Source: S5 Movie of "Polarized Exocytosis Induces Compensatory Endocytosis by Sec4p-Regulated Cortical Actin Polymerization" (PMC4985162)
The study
The authors use live imaging of Saccharomyces cerevisiae, with binding and actin assays, to ask whether the Rab GTPase Sec4p, a known regulator of polarized exocytosis, is also connected with endocytosis at cortical actin patches.

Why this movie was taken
It compares three strains side by side: wild type (left), sec2-41 (middle) and sec4-8 (right), after 60 min at 37°C. Both mutations are temperature-sensitive; Sec2p is the exchange factor that activates Sec4p. Red is Sla1p-RFP, an endocytic coat adaptor; green is Abp1p-GFP, an actin-binding protein of patches; yellow is overlap. Red and green arrowheads point to Sla1p and Abp1p particles, yellow ones to overlap; circles mark examples of co-localization. The caption says tracking begins immediately after photobleaching. Confocal fluorescence; total acquisition 2 min, compressed to 5 frames/s. No clock or scale bar is visible in the frames supplied; the interval and whether these are single planes or projections are not stated.

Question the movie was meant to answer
How do the position, number, timing and movement of Sla1p and Abp1p particles compare among the three strains?

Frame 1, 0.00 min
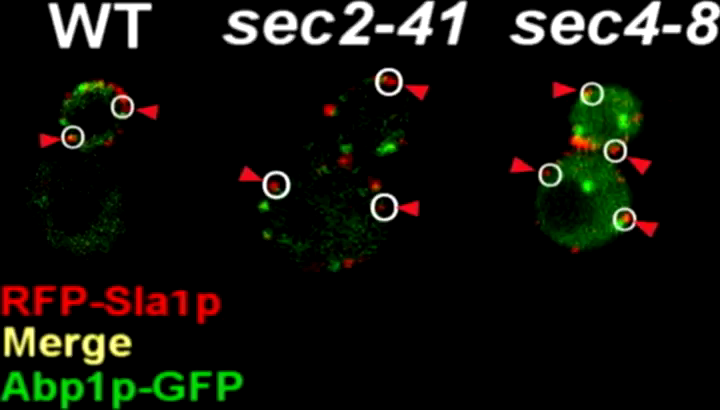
Each of these budding yeast cells takes up membrane at cortical endocytic sites. In work on wild-type yeast, Sla1p joins the coat first and helps restrain and then organise actin assembly. Arp2/3-driven branched actin, marked by Abp1p, then forms for roughly 10–20 s, pushes the membrane inward against turgor, and disassembles after the vesicle is released. A Sla1p spot should therefore gain Abp1p, lose Sla1p, and leave Abp1p moving briefly inward. Sec2p activates Sec4p on secretory vesicles bound for the bud, so the two mutants test whether losing this exocytic switch also disturbs endocytosis.

The wild-type cell is polarised: Sla1p and Abp1p crowd the bud cortex, while its mother has almost no distinct patches. In sec2-41, patches are scattered around both mother and bud, many carrying mainly one marker. In sec4-8, Sla1p gathers at the neck and also sits on the mother cortex, and Abp1p is strongly diffuse in the cytoplasm. It still forms foci in the bud and one away from the mother's edge, and two of the four circled coats, on the bud and on the right mother cortex, already have Abp1p on their cytoplasmic side. The haze could mean less Abp1p is held in patches, but expression or display scaling could also produce it. Most other circled sites are Sla1p-rich, probably early coats, though order and lifetime cannot be judged yet.

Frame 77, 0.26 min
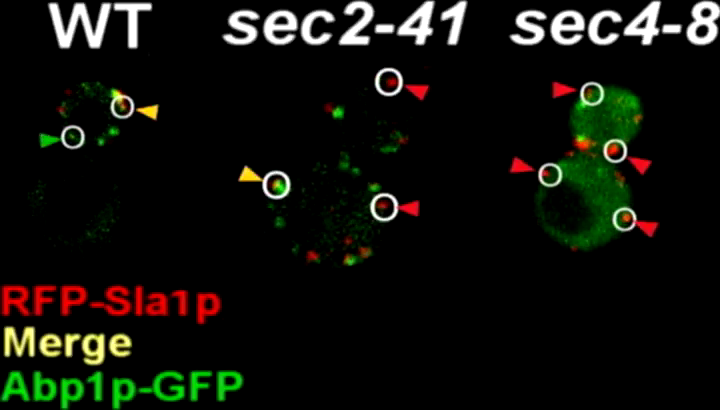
The wild-type bud completes most of the coat-to-actin handover at one circled site: the patch on the neck side of the bud is Sla1p-rich with a little Abp1p at first, passes through overlap, and keeps mainly Abp1p by about 13 s. Its remaining Abp1p is faint by the end, as expected if the coat has come off and the actin is disassembling, although vesicle release itself is not visible. The second circled site gains overlap only now, so neighbouring sites run on independent clocks.

The sec2-41 cell can also recruit actin. One mother-cortex coat gains Abp1p early, and the Abp1p builds up on its cytoplasmic side, yet Sla1p is still there about 10 s after overlap began. Uncircled sites on the bud and near the neck go from Sla1p to mainly Abp1p in the same interval, while two other circled coats remain Sla1p-only, so timing varies between sites.

In sec4-8, all four circled Sla1p sites stay in place, but two of them lose the Abp1p they began with. It leaves the right mother-cortex coat within about 3 s and the bud coat by about 8 s, and Sla1p remains at both. This suggests actin assembly without coat release, or actin of a neighbouring site passing by. The bright Abp1p spot inside the mother disappears, through disassembly or movement out of focus.

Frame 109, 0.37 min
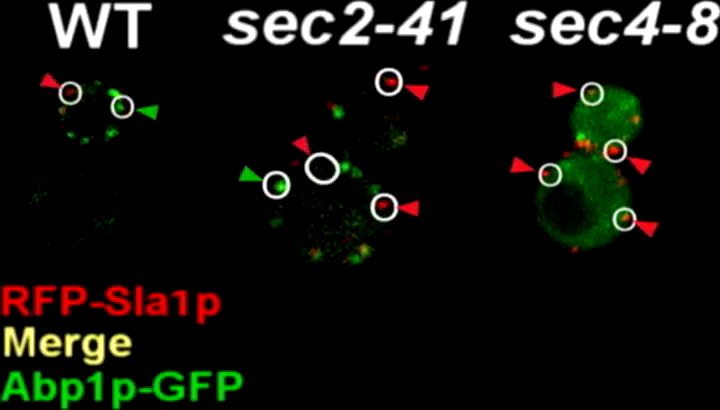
The sec2-41 cell now finishes the coat-to-actin handover it had seemed slow to make. At the mother-cortex site, the last Sla1p fades around 0.35 min while Abp1p stays bright and ends slightly deeper in the cell, consistent with an actin-coated invagination or vesicle moving inward. Overlap lasted roughly 15 s, so without full Sec2p function this site was slow but not blocked. Its other two circled coats still hold Sla1p without clear Abp1p.

In the wild-type bud, the second site goes from overlap to mainly Abp1p within a few seconds, the first site's faint Abp1p is no longer distinct, and a new Sla1p site is being followed near the bud tip. Sites are turning over within the bud.

The four followed sec4-8 sites still hold Sla1p in place, now for over 20 s. Yet an Abp1p spot brightens briefly on the bud cortex, and another persists beside the neck Sla1p cluster, so this cell can probably still assemble patch actin. The defect may lie in how actin assembly is coupled to coat release at individual sites.

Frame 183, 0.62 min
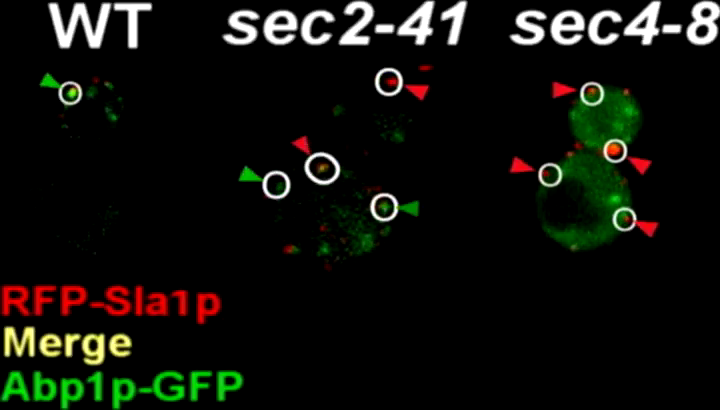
The sec2-41 cell shows that its endocytic sites differ widely in timing. A second mother-cortex coat held Sla1p alone until about 0.5 min, then passed through overlap to mostly Abp1p within roughly 5 s, so once triggered its handover is fast. By contrast, Abp1p at the first site fades gradually and is nearly gone only now, about 15 s after losing its coat, suggesting slow actin disassembly, though bleaching or focus may contribute. Near the neck, new Sla1p appears and gains Abp1p within a few seconds, while the bud coat is still Sla1p-only. Reduced Sec2p function may therefore make initiation and disassembly irregular rather than block them.

The wild-type bud-tip site builds strong Abp1p from about 0.43 min, but Sla1p still overlaps it more than 10 s later, so this wild-type handover is not especially fast.

In sec4-8, the bud coat gains clear Abp1p at about 0.51–0.58 min, then loses it again while its Sla1p stays. Actin thus reaches this coat without completing a handover, unless a neighbouring patch passed by. The right mother-cortex Sla1p dims to a faint trace near 0.5 min and brightens again, so it may be two successive coats in one place. Sla1p intensifies at the circled neck site while the cluster across the neck shrinks. A new Abp1p spot forms just inside the mother cortex, near a followed coat but separate from it.

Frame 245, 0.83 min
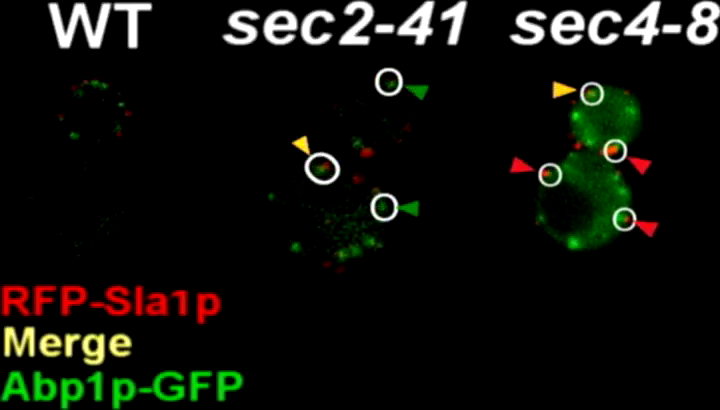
The sec4-8 cell recruits Abp1p at three of its four followed coats, but none has yet clearly lost Sla1p. At the right mother-cortex coat, Abp1p builds on the cytoplasmic side from about 0.73 min and is fading by 0.83 min, with the Sla1p still in place; this looks like an actin attempt that does not release the coat, or a neighbouring patch passing by. The bud coat, which had gained and lost Abp1p earlier, overlaps with it again from about 0.75 min while its Sla1p falls, and the left mother-cortex coat gains slight overlap near 0.8 min. The weak step may therefore be sustaining actin and releasing the coat, not only triggering assembly.

In sec2-41, the bud coat holds Sla1p alone for almost 40 s. Abp1p then appears at its edge near 0.65 min, and Sla1p drops away quickly between about 0.75 and 0.83 min: a late start, then roughly 9 s of overlap. The near-neck site started early but keeps both markers for roughly 10 s. Abp1p at the right mother-cortex site also persists beyond 12 s, supporting irregular timing.

The wild-type bud clears the tip site's strong Abp1p by about 0.8 min, after roughly 15 s in which Sla1p overlapped it, while other Abp1p patches form around its cortex, so turnover stays polarised.

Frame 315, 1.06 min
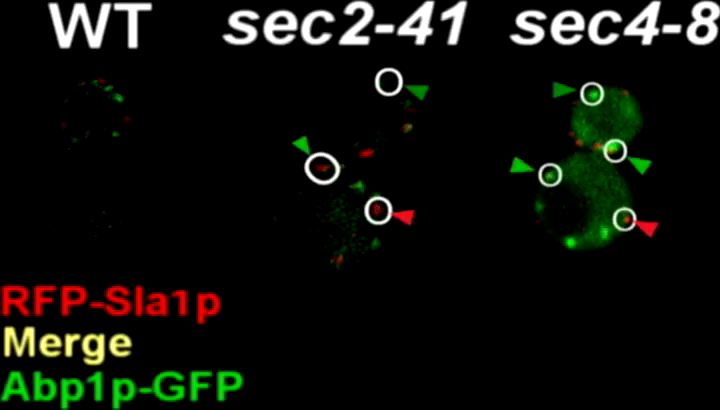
The sec4-8 coats turn out to be delayed rather than permanently stalled. The bud site loses its Sla1p by about 0.9 min and keeps bright Abp1p for more than 8 s afterwards. The left mother-cortex site, which already showed slight overlap, builds Abp1p and loses most of its Sla1p by about 1.0 min, so overlap there lasted roughly 13 s. The neck site builds Abp1p from about 0.9 min but keeps Sla1p along one side, so it is marked as Abp1p without a clean handover. Sla1p held these positions for almost a minute, and since Abp1p had come and gone at the bud site before, the delay may lie in completing the handover as well as in starting it. One mother-cortex Abp1p spot persists throughout, so actin disassembly may also be slow. The fourth site remains Sla1p-rich beyond 60 s, and its Abp1p has dispersed.

In sec2-41, Abp1p at the bud site disappears and a new Sla1p coat forms at the right mother cortex. The near-neck site is marked as Abp1p but visibly retains Sla1p, so coat release there is uncertain; the Sla1p could belong to a neighbouring coat. The wild-type bud gains a faint new Sla1p site at about 1.0 min while its other patches keep changing.

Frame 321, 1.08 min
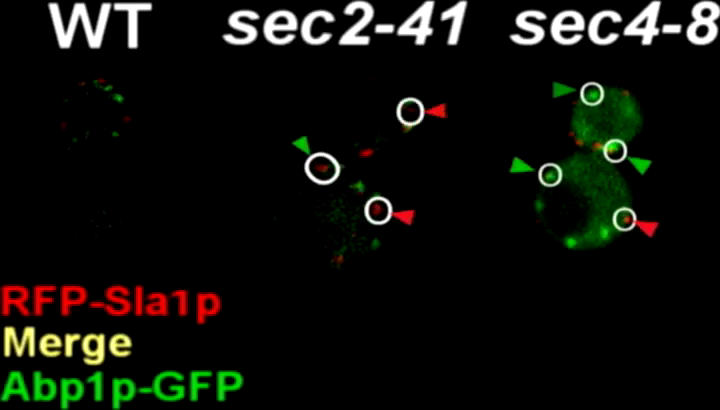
The endocytic sites barely change over this roughly one-second step, which is short compared with the several seconds that even the quickest handovers here have taken. In sec2-41, the newly followed bud coat is a faint Sla1p patch that was already there beside a neighbouring patch carrying both markers, so it is a newly chosen site rather than a coat that has just formed. Its weak Sla1p could mean a coat still assembling, one partly out of focus, or one losing Sla1p; only its later course can tell, particularly as a trace of Abp1p lies at its edge. The site followed before it, farther along the bud, is empty, consistent with its actin having disassembled.

In sec4-8, the bud, neck and left mother-cortex sites keep their Abp1p, the neck site still with some Sla1p alongside it. The fourth site remains Sla1p-rich, so its delay before coat release lengthens further. Wild-type patches stay confined to the bud.

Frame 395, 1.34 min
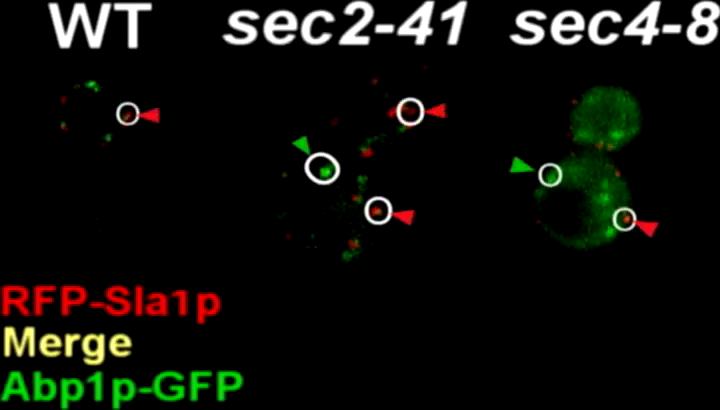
In sec4-8, the sites that gained Abp1p now lose it at very different rates. The bud site's Abp1p fades into the cytoplasmic haze by about 1.2 min. The neck site's Abp1p fades steadily and is no longer a distinct focus by 1.34 min, though a trace of Sla1p stays with it almost to the end, so its handover never becomes clean. The left mother-cortex site keeps a weaker Abp1p focus more than 20 s after gaining it, so actin turnover there is probably slow. Sla1p still marks the fourth site at about 80 s while Abp1p brightens nearby without clearly joining it. This suggests that actin is available but is not being built on this coat now.

In sec2-41, the near-neck Sla1p gains adjacent Abp1p near 1.13 min, then disappears, leaving bright Abp1p alone. The uncertain Sla1p was therefore probably a second, neighbouring coat rather than one failing to release. The right mother-cortex coat begins to gain Abp1p by the end. The bud coat's Sla1p strengthens until about 1.25 min, favouring continued assembly at first, and then starts to weaken.

The wild-type bud's newest Sla1p site strengthens without clear Abp1p while its Abp1p patches keep rearranging along the bud cortex.

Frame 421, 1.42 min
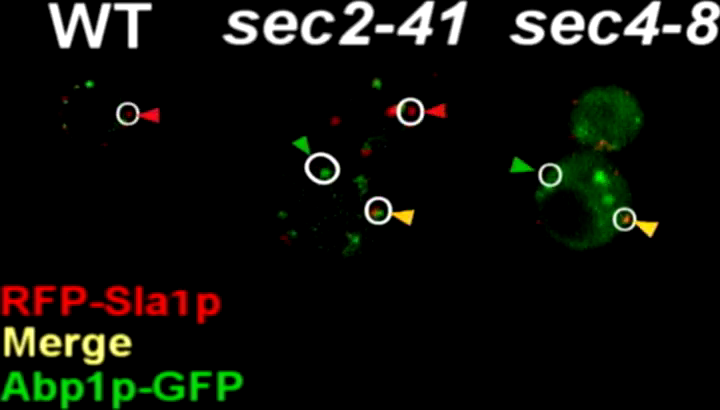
The fourth sec4-8 site now gains Abp1p on top of its Sla1p. After about 80 s in which Sla1p marked this position, and an earlier Abp1p focus beside it that left the coat in place, weak overlap appears near 1.38 min, though the diffuse Abp1p makes its onset hard to time. All four followed sites have therefore reached overlap, which argues against a complete block. Brighter Abp1p foci rearrange just inside the same mother cortex, either as one actin patch moving or as separate patches assembling and disassembling. At the left mother cortex, Abp1p has almost sunk into the haze, nearly 30 s after it appeared, consistent with slow disassembly.

In sec2-41, the right mother-cortex coat builds Abp1p while its Sla1p falls, and an uncircled bud site goes from Sla1p to mainly Abp1p within about 5 s. At the followed bud site, Sla1p drops to a trace near 1.35 min as Abp1p shows at its edge, and a compact, brighter Sla1p spot then forms within a few seconds. This is probably a second coat replacing the first, although a focus change could look similar.

The wild-type bud loses one Abp1p patch near its neck side; its newest coat stays faint and without clear Abp1p.

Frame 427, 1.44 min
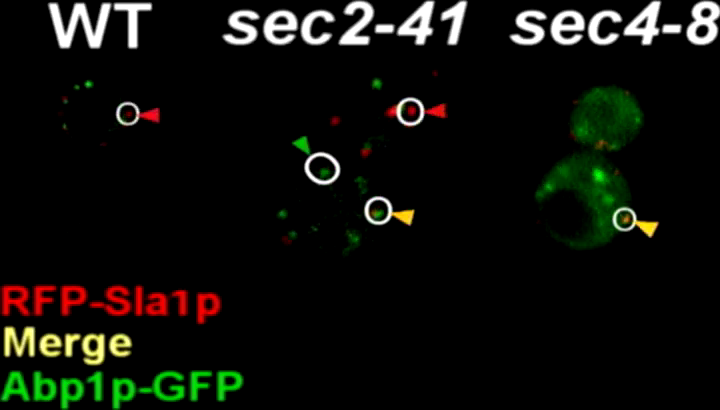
The endocytic sites change little over this second or so, so most differences are too small to separate from flicker. In sec4-8, the left mother-cortex site is no longer followed, and no distinct Abp1p focus stands out from the haze where it was. Its actin has probably disassembled, about 30 s after it appeared. However, a small Abp1p focus lies just beside that position, along the cortex next to the dark vacuole-like region. It could be a neighbouring patch or the same one displaced, so the end of that lifetime is not certain. The fourth coat keeps its Sla1p–Abp1p overlap, which supports real actin recruitment there.

In sec2-41, the right mother-cortex site shifts further from Sla1p toward Abp1p, as expected late in a handover, and the near-neck Abp1p dims a little. The compact Sla1p spot at the followed bud site still lacks Abp1p, as does the faint wild-type coat.

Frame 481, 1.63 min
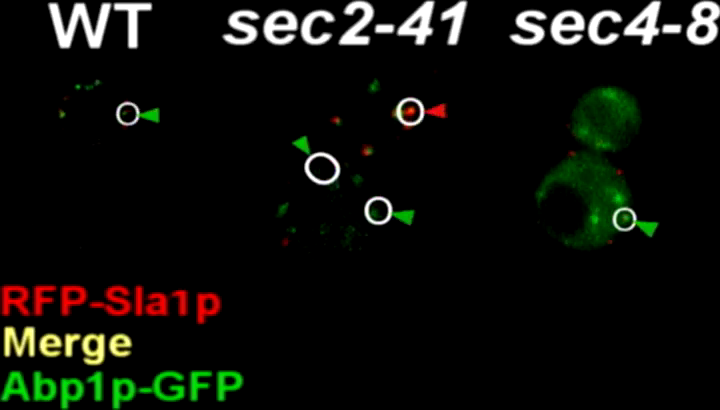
In sec4-8, the fourth site completes its handover: Sla1p fades from about 1.5 min and Abp1p dominates by 1.60 min. Overlap lasted roughly 13 s, about as long as at the left mother cortex, and this time the actin did not leave until the coat signal had gone. The brighter Abp1p foci inside the mother shift position and separate, one toward the cortex and another beside the vacuole-like region. This favours movement of actin-coated structures, perhaps internalised vesicles, over assembly in place, though focus changes could mimic it. At the neck, Sla1p gives way to Abp1p.

In sec2-41, near-neck Abp1p disappears by about 1.54 min, after roughly 20 s. The right mother-cortex site loses Sla1p by about 1.47 min, after about 10 s of overlap, while two uncircled sites gain Abp1p. The compact coat at the followed bud site begins to gain weak Abp1p within it near 1.6 min, some 13 s after it formed, and remains Sla1p-rich.

The wild-type site passes from Sla1p through overlap to faint Abp1p within about 5 s, after showing Sla1p for almost half a minute. Its handover is brisk, but a long Sla1p phase is evidently not limited to the mutants.

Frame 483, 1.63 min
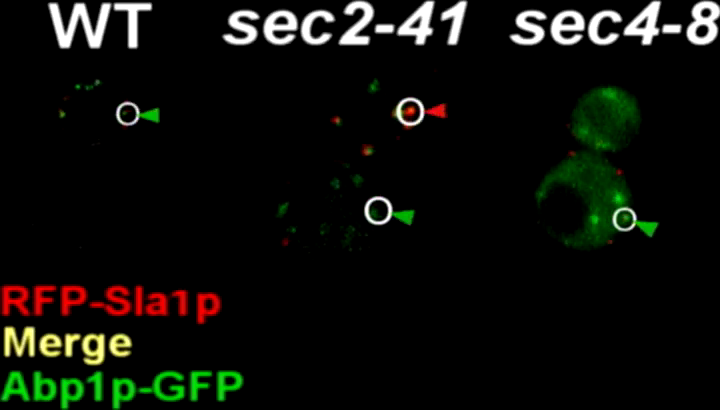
The endocytic sites do not measurably change in any of the three cells, because almost no time passes, far less than the roughly 4–5 s of the quickest handovers seen here.

In sec2-41, the near-neck site is no longer followed. No distinct Abp1p remains at its centre, which fits actin disassembly after a lifetime of about 20 s. A faint Abp1p focus does lie just beside it, toward the mother's interior, where the circle's edge had partly covered it. This could be a neighbouring patch, or the same actin-coated structure displaced inward and dimming, so the earlier 1.54 min end point is best read as loss from the followed position rather than certain disassembly.

The sec2-41 bud coat remains Sla1p-rich with weak Abp1p overlapping it and more beside it. Abp1p stays faint at the right mother-cortex site and at the wild-type site, and persists at the fourth sec4-8 site.

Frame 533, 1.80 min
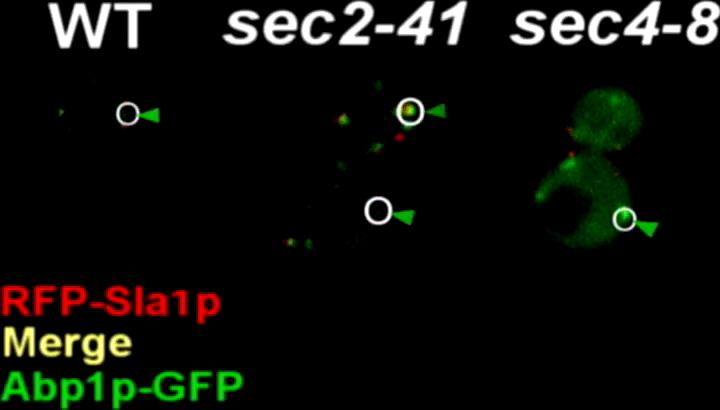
The followed sec2-41 bud site now assembles much more actin. Abp1p, weak at first, builds up on the coat over about 7 s from 1.69 min, some 18 s after this compact Sla1p spot formed. Sla1p has marked the position for more than 35 s, but probably as two successive coats. The site is labelled Abp1p at the end but still carries overlapping Sla1p, so coat release is not finished. Another bud coat and one at the far mother cortex also gain Abp1p, a new Sla1p site appears beside the followed bud coat, and several mother Abp1p patches disappear.

In sec4-8, the Abp1p focus beside the vacuole-like region disperses by about 1.72 min. Its cortical neighbour moves toward the last followed site, so the bright Abp1p there may now belong to a different patch, making that lifetime uncertain. Abp1p builds up next to Sla1p on the mother side of the neck, and a focus persists and brightens at the left mother cortex.

The wild-type bud loses most of its Abp1p patches without clear new Sla1p. This is consistent with rapid disassembly, but bleaching or focus drift could exaggerate the loss.

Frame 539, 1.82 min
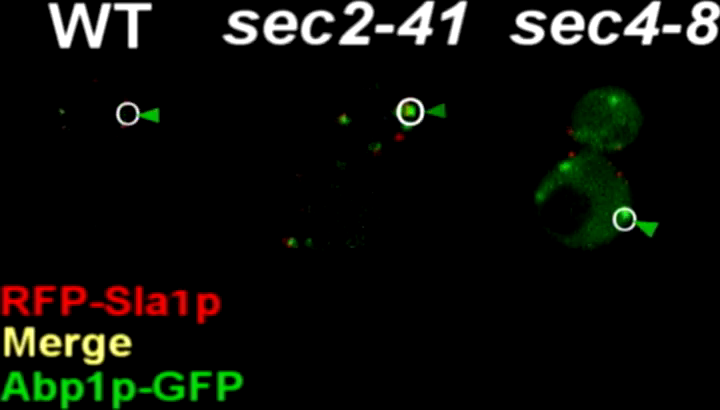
The endocytic sites change only slightly over this second or so. In sec2-41, the right mother-cortex site is no longer followed, and no distinct Abp1p remains there. It had already faded by 1.80 min, so its actin probably disassembled within about 15 s of losing its coat, although loss of focus is also possible. The followed bud coat is still mid-handover: Abp1p looks slightly stronger, while Sla1p persists on one side of it. This partial separation fits actin growing beside a coat that has not fully come off. The neighbouring Sla1p site still lacks clear Abp1p.

In sec4-8, the Abp1p focus on the mother side of the neck shifts slightly away from the neighbouring Sla1p, deeper into the mother. This could be early inward movement of an actin patch, but one small step cannot establish that. An Abp1p focus in the bud also brightens a little, while the last followed site keeps its Abp1p.

The wild-type bud remains nearly free of patches, with no clear new coat.

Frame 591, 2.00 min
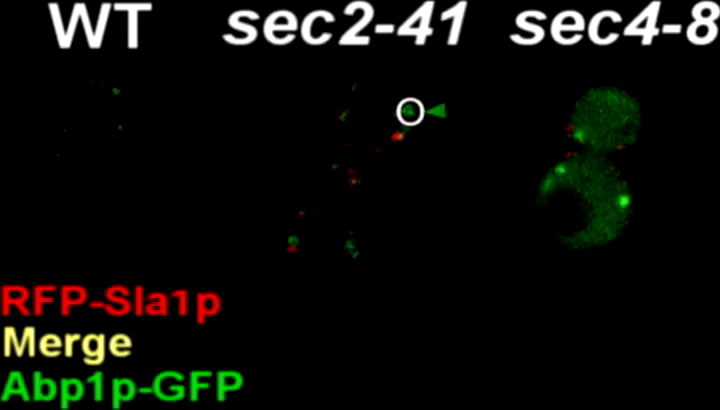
The followed sec2-41 bud coat completes its handover: Sla1p is nearly gone by about 1.88 min, at least 15 s after overlap first appeared, and the Abp1p left behind dims by 2.00 min, consistent with actin disassembly. The neighbouring Sla1p site brightens and gains slight overlap at its edge only at the end. At the far mother cortex, Sla1p fades and then reappears beside persistent Abp1p, probably as a second coat. New Sla1p and Abp1p elsewhere in the mother show that initiation continues, still scattered.

In sec4-8, Abp1p at the last followed site leaves its position between about 1.94 and 2.00 min, and a bright focus appears just beside it and then farther along the cortex toward the neck. An actin-coated structure may have moved, or a neighbouring patch may have replaced it. The bud's far Abp1p focus disperses by about 1.91 min while another builds beside Sla1p on the bud side of the neck, and the left mother-cortex focus becomes diffuse.

Faint Abp1p foci reappear around the wild-type bud cortex, so its endocytosis had not stopped.

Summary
Yeast endocytic sites normally recruit Sla1p with the coat, add Abp1p-marked actin, lose the coat, then disassemble the actin. Wild-type sites stay confined to the bud. The four followed there overlapped for about 5–15 s, and one showed Sla1p for almost half a minute before its handover. Few patches remained by 1.80 min, although bleaching or focus may contribute.

In sec2-41, sites are scattered over mother and bud and keep initiating to the end. Some coats gained Abp1p within seconds, others only after about 30–40 s; overlap lasted about 5–17 s.

In sec4-8, Sla1p marked the four followed positions for about 55–95 s. Abp1p did reach some of them earlier: the bud coat near 0.00 and 0.51–0.58 min, and the right mother-cortex coat near 0.00 and 0.73–0.83 min, each time without removing the Sla1p. The bud and left sites finally lost Sla1p by 0.9–1.0 min and the right one by about 1.6 min; the neck site never separated cleanly. Abp1p lingered for about 30 s at one site. Both mutants therefore seem to desynchronise the sequence rather than abolish it, and sec4-8 often fails to complete it at first.

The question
The movie answers this partly. Position differs clearly at 0.00 min: wild-type particles crowd the bud, whereas both mutants also carry them on the mother cortex. Timing differs mainly in how long Sla1p occupies a site: longest in sec4-8, variable in sec2-41 and overlapping with wild type. The length of the overlap does not separate the strains. Number is unreliable: Sla1p signal outside the circles falls by more than 90% in wild type and sec4-8, the diffuse Abp1p of sec4-8 by about a third, and the haze affects detection. Movement is weakest: some Abp1p moved inward or along the cortex (sec2-41 at 0.37 min, sec4-8 at 1.63 and 2.00 min), but replacement by neighbouring patches cannot be excluded. With one cell per strain, chosen sites and coats already present at the start, times are often minimum estimates, and some long-lived Sla1p may be successive coats in one place.

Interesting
First, sec4-8 Abp1p comes and goes at coats that keep their Sla1p. Sec4p may help sustain actin assembly or couple it to coat release, directly or through cargo or lipid delivered by exocytosis. I am moderately confident in the pattern, not its cause, since neighbouring patches could pass by. Imaging Las17p or Myo5p with Sla1p across many cells, soon after the temperature shift and with other late secretory mutants, could separate these.

Second, Sla1p reappears where a coat has just left or beside persistent Abp1p in sec2-41: near the neck around 1.06–1.17 min, on the bud near 1.35–1.43 min and at the far mother cortex by 2.00 min. This could indicate repeated initiation in cortical hotspots, or chance in a crowded region; confidence is low. TIRF mapping against randomised positions would test it.

Third, sec4-8 combines diffuse Abp1p with bright, shifting foci and slow clearance. In other work, deleting the Abp1p SH3 domain, which recruits coat-disassembly factors, slows Abp1p disassembly and produces cytoplasmic clusters (PMC10011730), so weak recruitment of these factors is one possible explanation. Confidence is low, as expression, display scaling or cell-cycle stage could contribute. Measuring Abp1p levels, FRAP, and imaging Ark1p or Prk1p with FM4-64 would help.

